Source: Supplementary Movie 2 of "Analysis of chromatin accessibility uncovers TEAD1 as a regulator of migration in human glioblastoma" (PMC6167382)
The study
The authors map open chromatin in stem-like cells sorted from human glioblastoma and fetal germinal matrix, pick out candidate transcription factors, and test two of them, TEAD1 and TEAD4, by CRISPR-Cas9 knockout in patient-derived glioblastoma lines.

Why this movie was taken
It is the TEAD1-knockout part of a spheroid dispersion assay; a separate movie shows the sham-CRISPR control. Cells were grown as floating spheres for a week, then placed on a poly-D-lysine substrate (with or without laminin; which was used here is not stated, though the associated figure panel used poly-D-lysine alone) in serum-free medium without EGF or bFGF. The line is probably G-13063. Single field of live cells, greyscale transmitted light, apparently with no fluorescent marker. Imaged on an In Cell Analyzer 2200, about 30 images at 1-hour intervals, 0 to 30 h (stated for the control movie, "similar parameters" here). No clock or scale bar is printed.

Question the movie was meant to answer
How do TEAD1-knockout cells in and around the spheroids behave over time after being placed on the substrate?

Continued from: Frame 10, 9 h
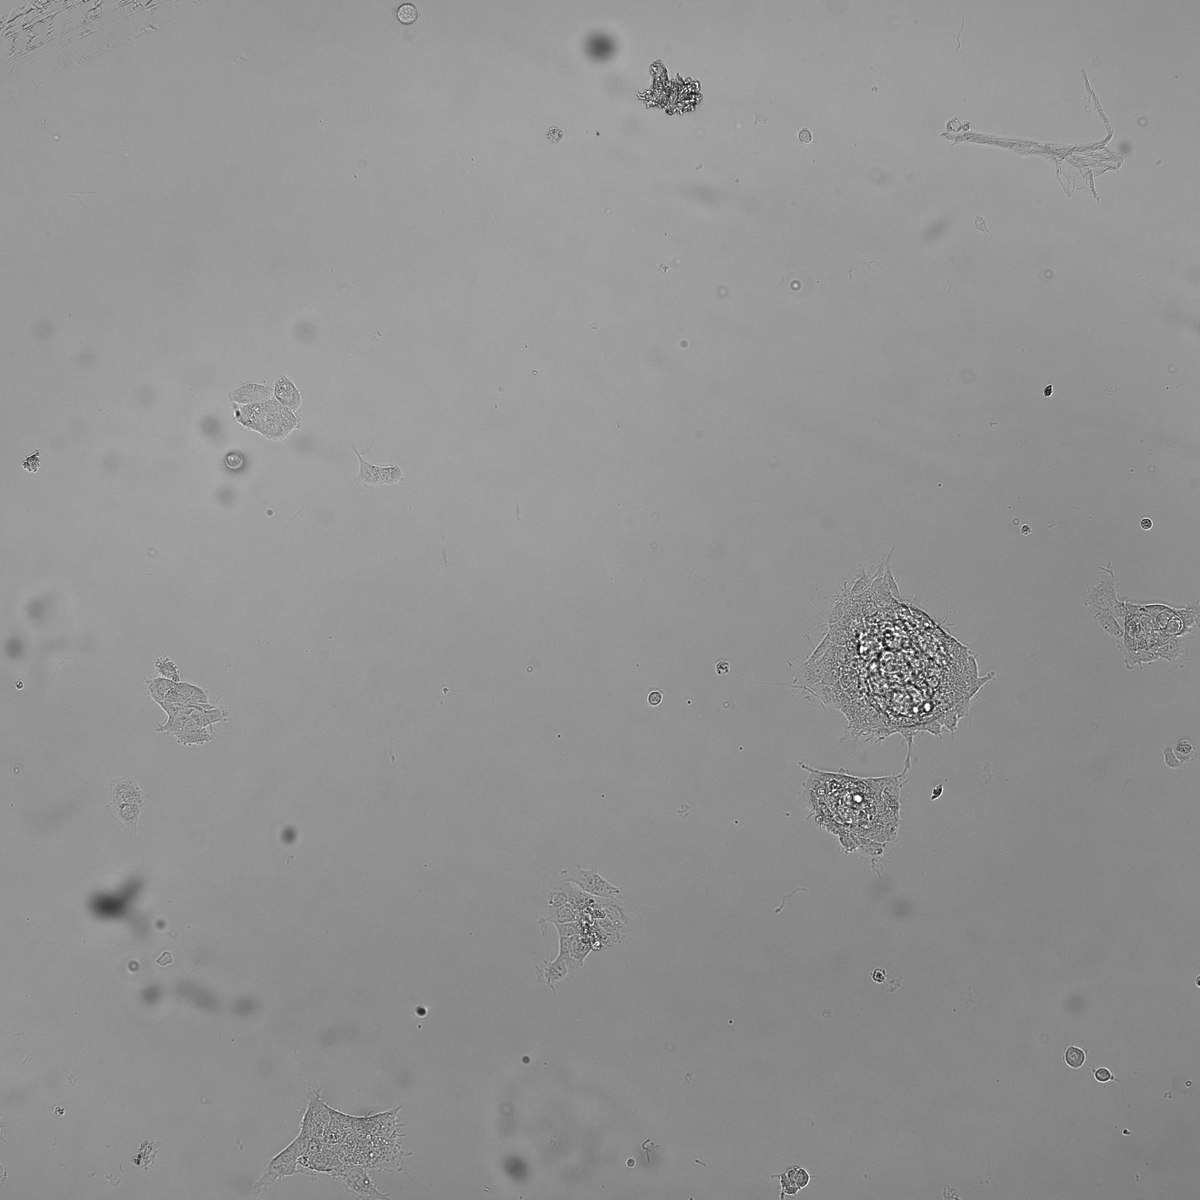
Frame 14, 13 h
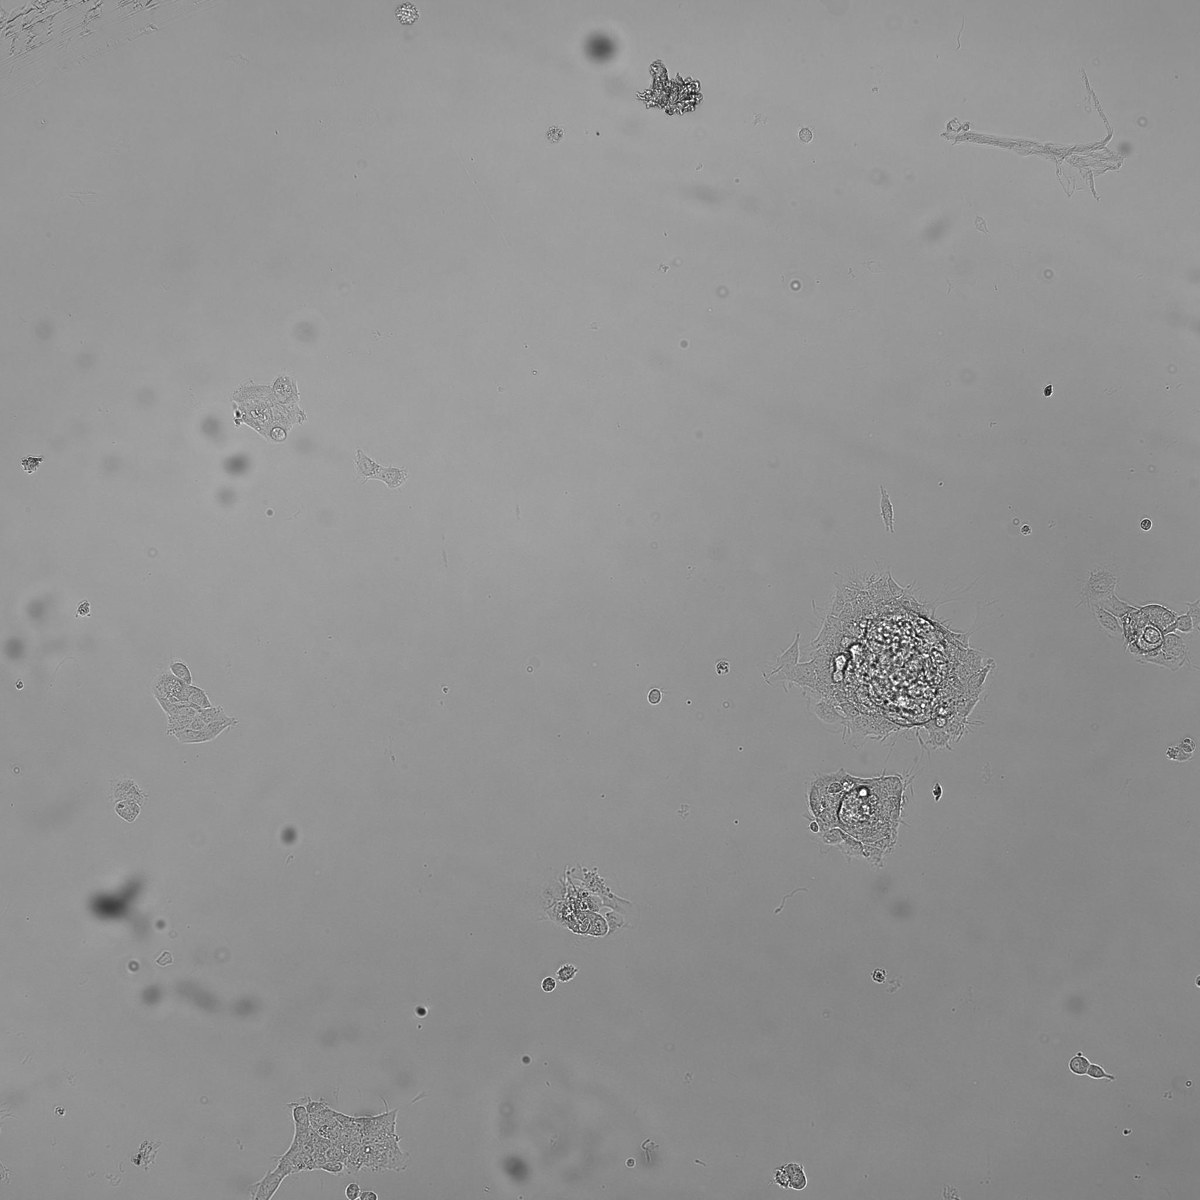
The knockout culture has begun to shed cells. On the largest spheroid, a cell pulled outward into a tapering shape by 10 h, narrowed at its rear by 11 h, and was free as a spindle by 12 h, staying detached at 13 h. Its adhesions must therefore have outpulled its junctions, so detachment is possible without TEAD1. It is so far the only clear escape from that spheroid, although another cell at its edge stretches outward.

The tapering cluster lost its tail cell between 11 and 12 h, and a cell parted from the smallest spheroid's sheet at about the same time. By 13 h a pair of small round cells lies at each site where one free cell lay at 12 h, perhaps daughters of a division, though chromosomes are not visible.

Contacts also form and fail. The process linking the two spheroids was gone by 10 h, whereas a loose round cell probably joined the close-up group at 11 h and stayed round. The lone cell of the close-up is now two cells joined by a narrow contact; nothing was seen to join it, so it probably divided between images.

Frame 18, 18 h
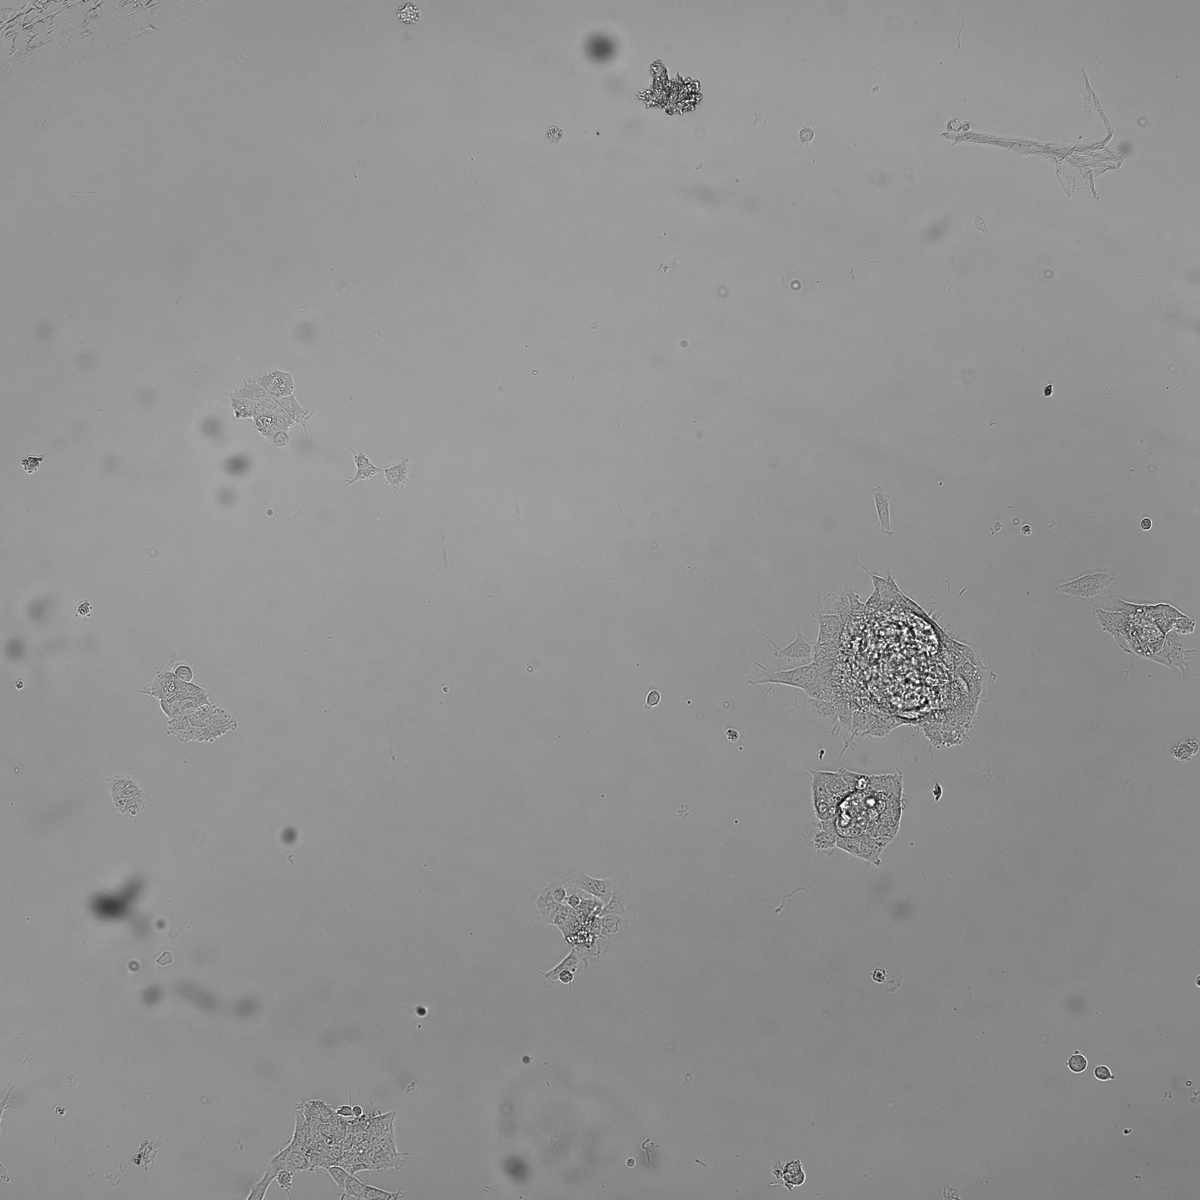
The TEAD1-knockout cells keep pulling outward, but little of that force becomes lasting dispersal. The spindle that escaped the largest spheroid has hardly moved since 13 h. A skirt cell behind it spread a fan of fine filopodia toward it at 14 h and stretched its body the same way at 17 h, then shortened by 18 h, so its adhesions probably failed or its junctions held. Long thin processes from another part of the margin reached out at 14-17 h and were also withdrawn or broken by 18 h. At another edge, one cell has drawn out a long taper and a triangular neighbour may be detaching. The spheroid's thick core remains, and smoother edges between corners again suggest tension. One spindle now stands apart from the right-hand cluster, probably the cell attached there at 13 h.

Earlier separations are being undone. Beside the smallest spheroid's sheet, the round pair gave way to flat, elongated cells, which fits daughters re-spreading after division, and by 16-17 h these were joined to the sheet again. Beside the tapering cluster, only one of the pair re-spread, by 14 h, and it reached back to touch the cluster by 18 h; its partner stayed round, so division is less certain there.

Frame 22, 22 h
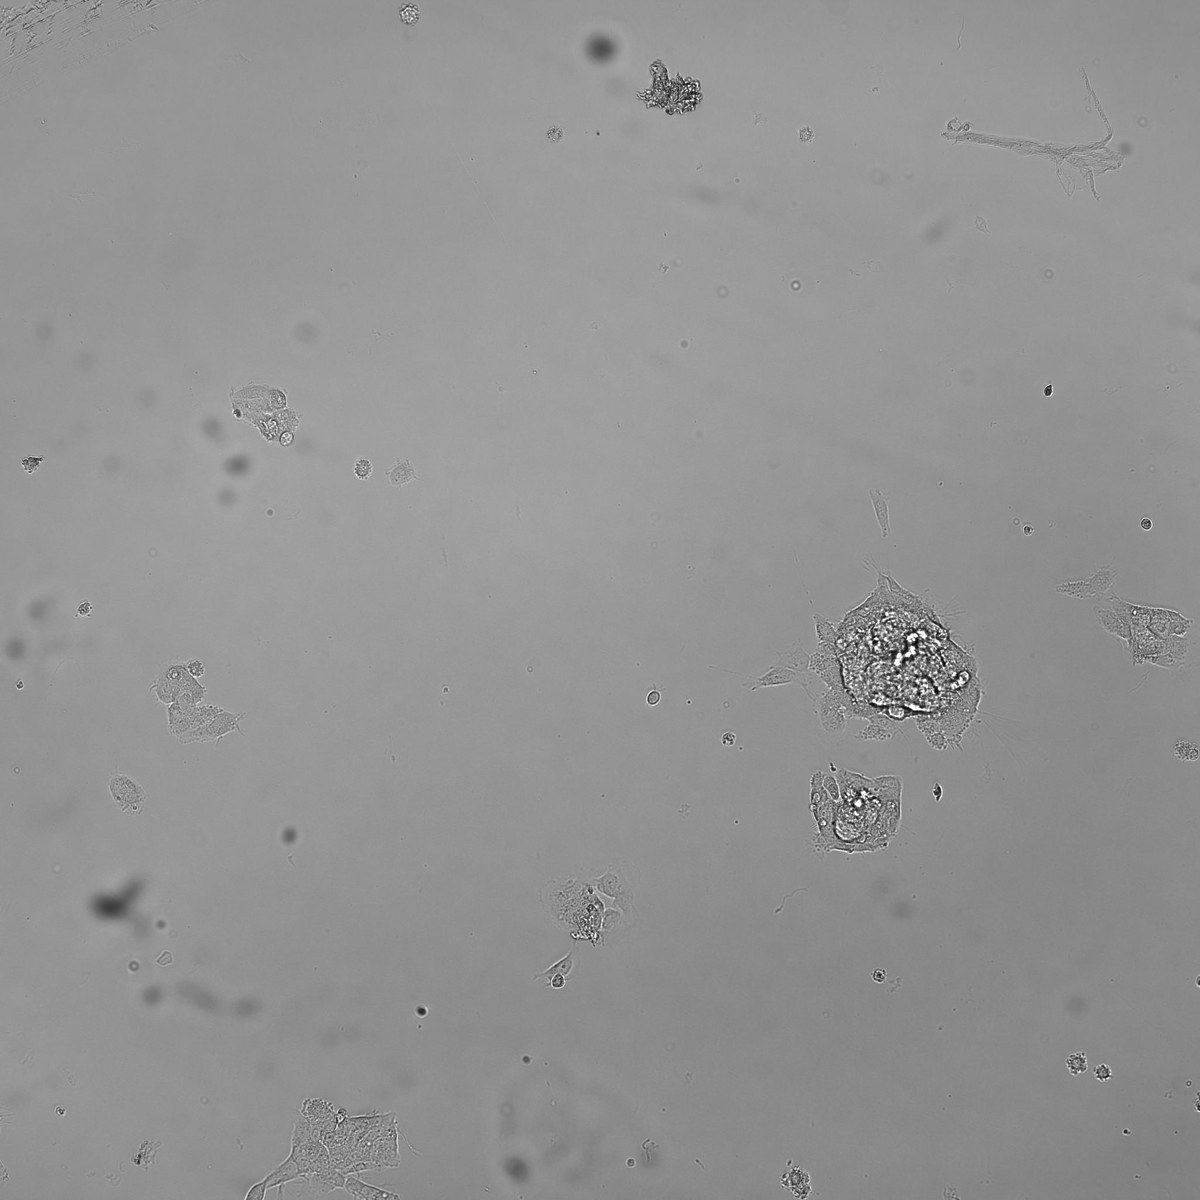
The largest knockout spheroid is now contracting more than it spreads. Its footprint shrank by roughly a sixth between 18 and 22 h, most visibly from 21 h: the skirt beside the escaping cells drew in to separate lobes, while the core looked broader, thicker and dark-rimmed again. Actomyosin tension is probably drawing weakly anchored cells back onto the mound, although upward heaping or cell stress could look similar.

The long-tapered cell stayed attached through 20 h, then became a spindle by 21 h, with a fine process ahead of it. It is a second probable escape, but its body has scarcely advanced, so detachment owes much to the sheet retreating behind it. The earlier spindle also stays near the spheroid.

Adhesion is failing elsewhere too. The middle spheroid pulled in its lower corner, and the tapering cluster opened a gap between its cells. One of the two joined star-shaped cells rounded at 19 h and is still round and knobbly without visibly dividing, favouring detachment or stress over mitosis. In the sham control a spheroid keeps expanding over these same hours, so the retreat is not simply what this assay does to any spheroid.

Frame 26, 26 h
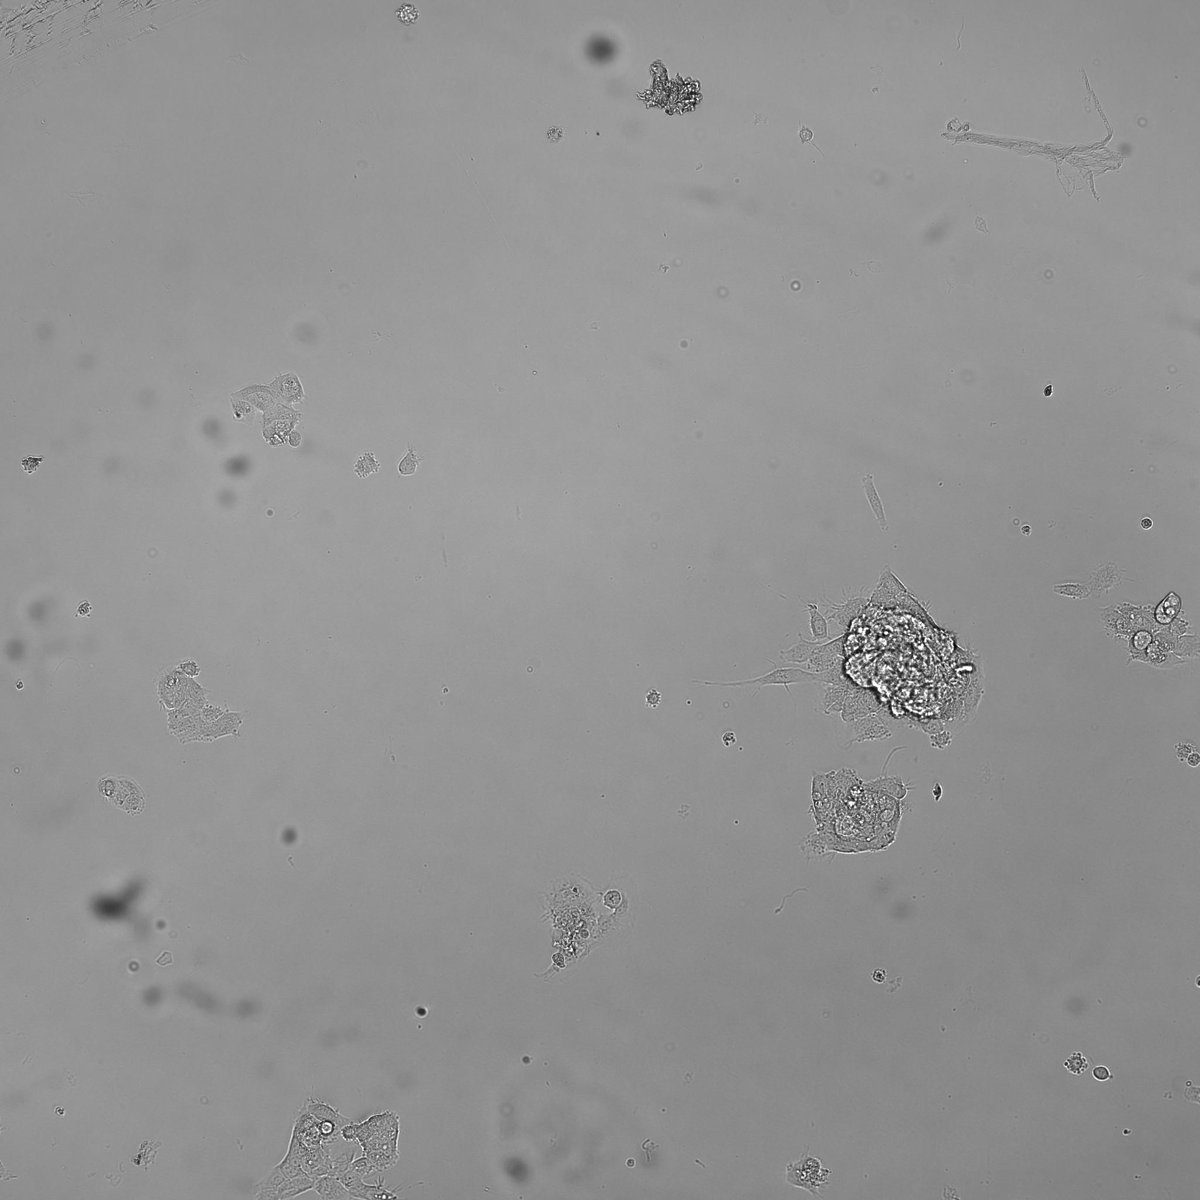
The largest knockout spheroid has separated into two behaviours: its upper mass compacts while cells on the substrate stay spread. The core drew into a tighter, darker-rimmed ball, probably by cortical tension and cell-cell adhesion, leaving flat cells exposed beside it. Those cells partly refilled the gaps, so the skirt's retreat at 22 h was temporary and general weak anchorage is less likely.

Protrusions reach far but do not carry cells with them. On the side away from the escapes, the margin sent out a process about as long as the core is wide by 24 h and had withdrawn it by 25 h. The second escaping spindle's front process, already near full length at 21 h, frayed at 22-23 h and then thickened again; its tip gained little, its body barely advanced and its rear again touches the skirt. A neighbour sent out branching processes from 23 h and narrowed, but also remains beside the spheroid.

Dispersal also reverses: the cell shed by the tapering cluster, tethered to it by a thin stalk, was drawn in against it by 25-26 h with its round partner. The middle spheroid, by contrast, flattened further and regained its lower corner as a round cell there spread. The smallest spheroid's sheet opened a cleft from 24 h, and two cells rounded up in the right-hand cluster, from either mitosis or lost adhesion.

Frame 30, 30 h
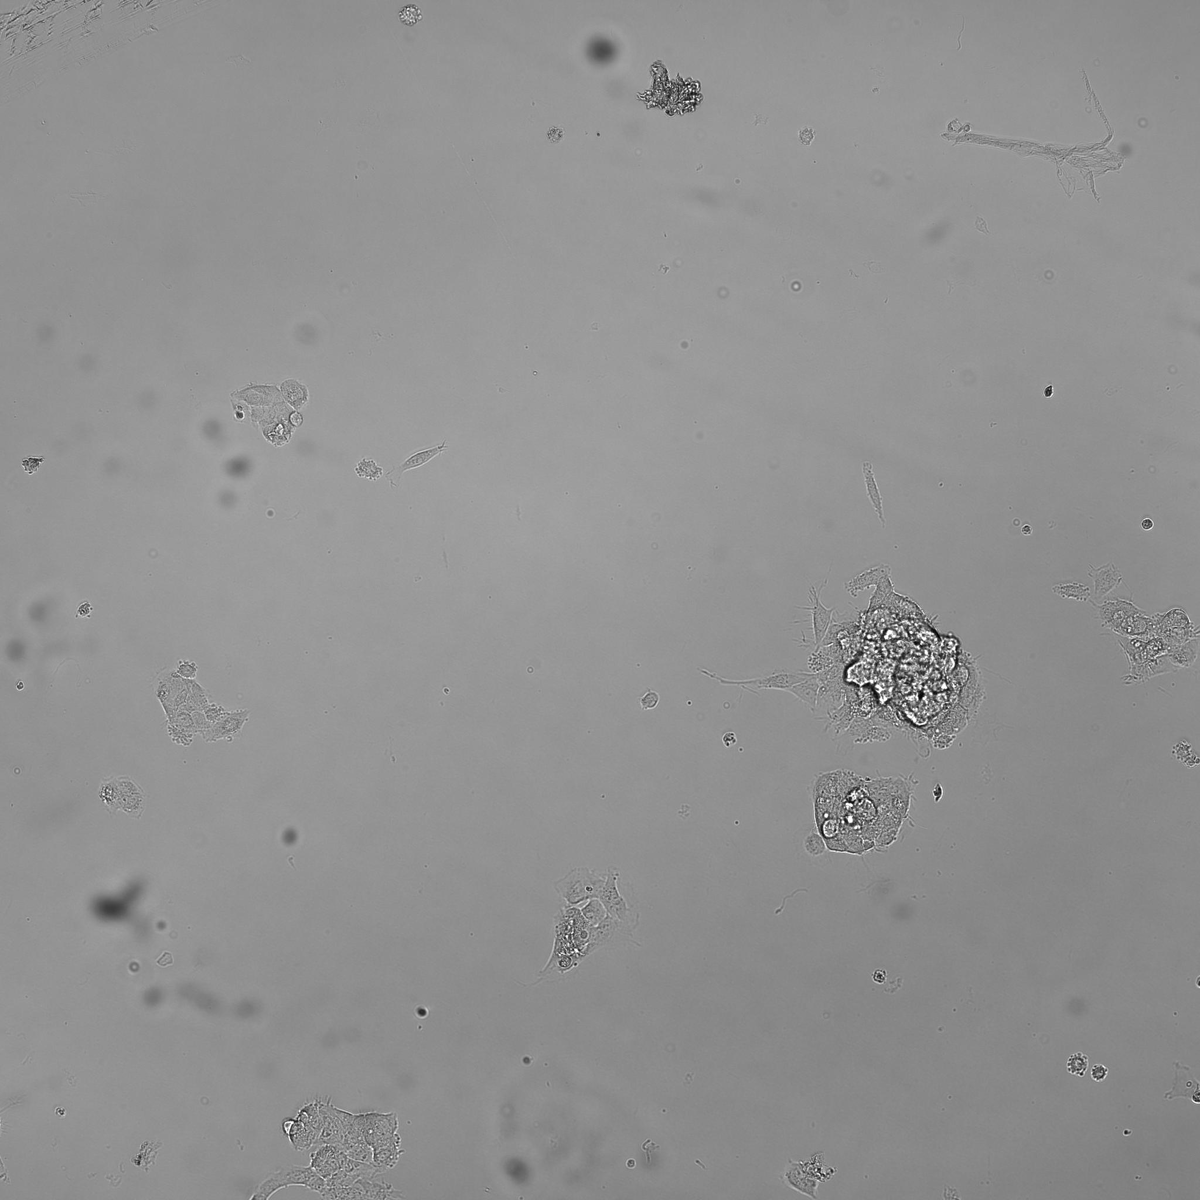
By 30 h the TEAD1-knockout cells are still active, but they keep reshaping in place more than they disperse. The largest spheroid's core remains thick, with a notch in its margin. A cell at its top corner spread sideways from 27 h into a broad, hooked lobe without leaving. The long spindle's front process branched while its rear stayed at the skirt, so adhesion at the tip probably never generated enough net traction to move the body.

Rounding was often reversible. A cell that had rounded in the tapering cluster at 26 h flattened by 27 h, and the right-hand cluster's round cells had largely re-spread by 30 h, which fits mitosis or brief loss of grip. The round partner of the tapering cluster's shed cell, however, is still round, so it may be dying. In the close-up, one isolated cell became a spindle at 30 h while its knobbly neighbour did not. The smallest spheroid's sheet nearly closed its cleft but gained a concave gap beneath. The middle spheroid lost its spread corner, leaving a round cell there.

TEAD1 is therefore not required for attachment, spreading or occasional detachment. The largest spheroid still covers only two to three times its starting area, whereas the sham spheroid passed ten times and flattened its core, so TEAD1 loss goes with much weaker dispersal.

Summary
Dispersal is a contest between cell-cell cohesion, which holds a sphere together, and adhesion-anchored protrusion, which pulls its edge outward. At 0 h the TEAD1-knockout spheroids were compact. Edge cells pushed out fine spikes, probably filopodia, by 1 h, and thin skirts by 2-3 h. The aggregates then flattened as cohesive sheets: the smallest spheroid lost its core by 5 h, while the largest broadened to between two and three times its starting area but stayed thick. By 9 h, straight or concave margins between corners suggested contractile tension held at a few strong adhesions. A cell left the largest spheroid at 12 h, and a second probably did by 21 h, but their bodies then barely advanced. Cells shed by two smaller groups at about 12 h went back: one was joined to its sheet again by 16-17 h, the other touched its cluster by 18 h and was drawn in by 25-26 h. At 21-22 h the largest spheroid's skirt shrank into lobes. Its core then compacted by 26 h, while cells on the substrate partly re-spread. At 30 h most cells remained in or beside their groups.

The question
The movie answers how the cells behave, and the sham control shows that it is abnormal. Knockout cells attach, spread (0, 3 and 9 h) and remain active for 30 h, pushing, contracting and occasionally detaching. Dispersal is sparse: at 22 and 30 h a few spindle-shaped cells lie near the largest spheroid, which keeps a thick core. The sham spheroid covers about three times its starting area by 3 h, against one and a half here, and more than ten times by 20 h, with its core flattened into a monolayer and single cells scattered around it. In the TEAD1 re-expression movie many cells scatter around spheroids that keep a thick core, which supports TEAD1 loss as the cause. The authors describe cells that set out and quickly retract. Here long processes and the skirt do withdraw and shed cells rejoin small groups, but the first cell to escape the largest spheroid stays out. The comparison remains one field each, and the sham sphere began larger, so replicates and matched sizes are still needed.

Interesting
First, the largest spheroid spread and then heaped up again (9, 22 and 30 h), as if cohesion and contractility overtook adhesion, while the sham spheroid went on flattening. The shape change is clear; the cause is uncertain, since cell stress could contribute. Myosin II inhibition, traction-force imaging and a viability dye would separate these.

Second, protrusion is uncoupled from movement of the cell body. The second escaping cell had a long front process from 21 h to 30 h while its body stayed put, and the spheroid margin extended a process about as long as its core is wide by 24 h, then lost it within an hour. Front adhesions may transmit too little traction, or the rear may stay tethered. I am fairly sure of the uncoupling, but it rests on a few cells. Labelled nuclei, paxillin imaging and a laminin comparison would test it.

Third, several isolated cells stayed round or granular while grouped cells spread. Groups may share secreted matrix or survival signals, but isolated cells may simply be dying, and one isolated cell did become a spindle at 30 h. Confidence is low. Conditioned matrix, laminin and a death reporter could distinguish these.

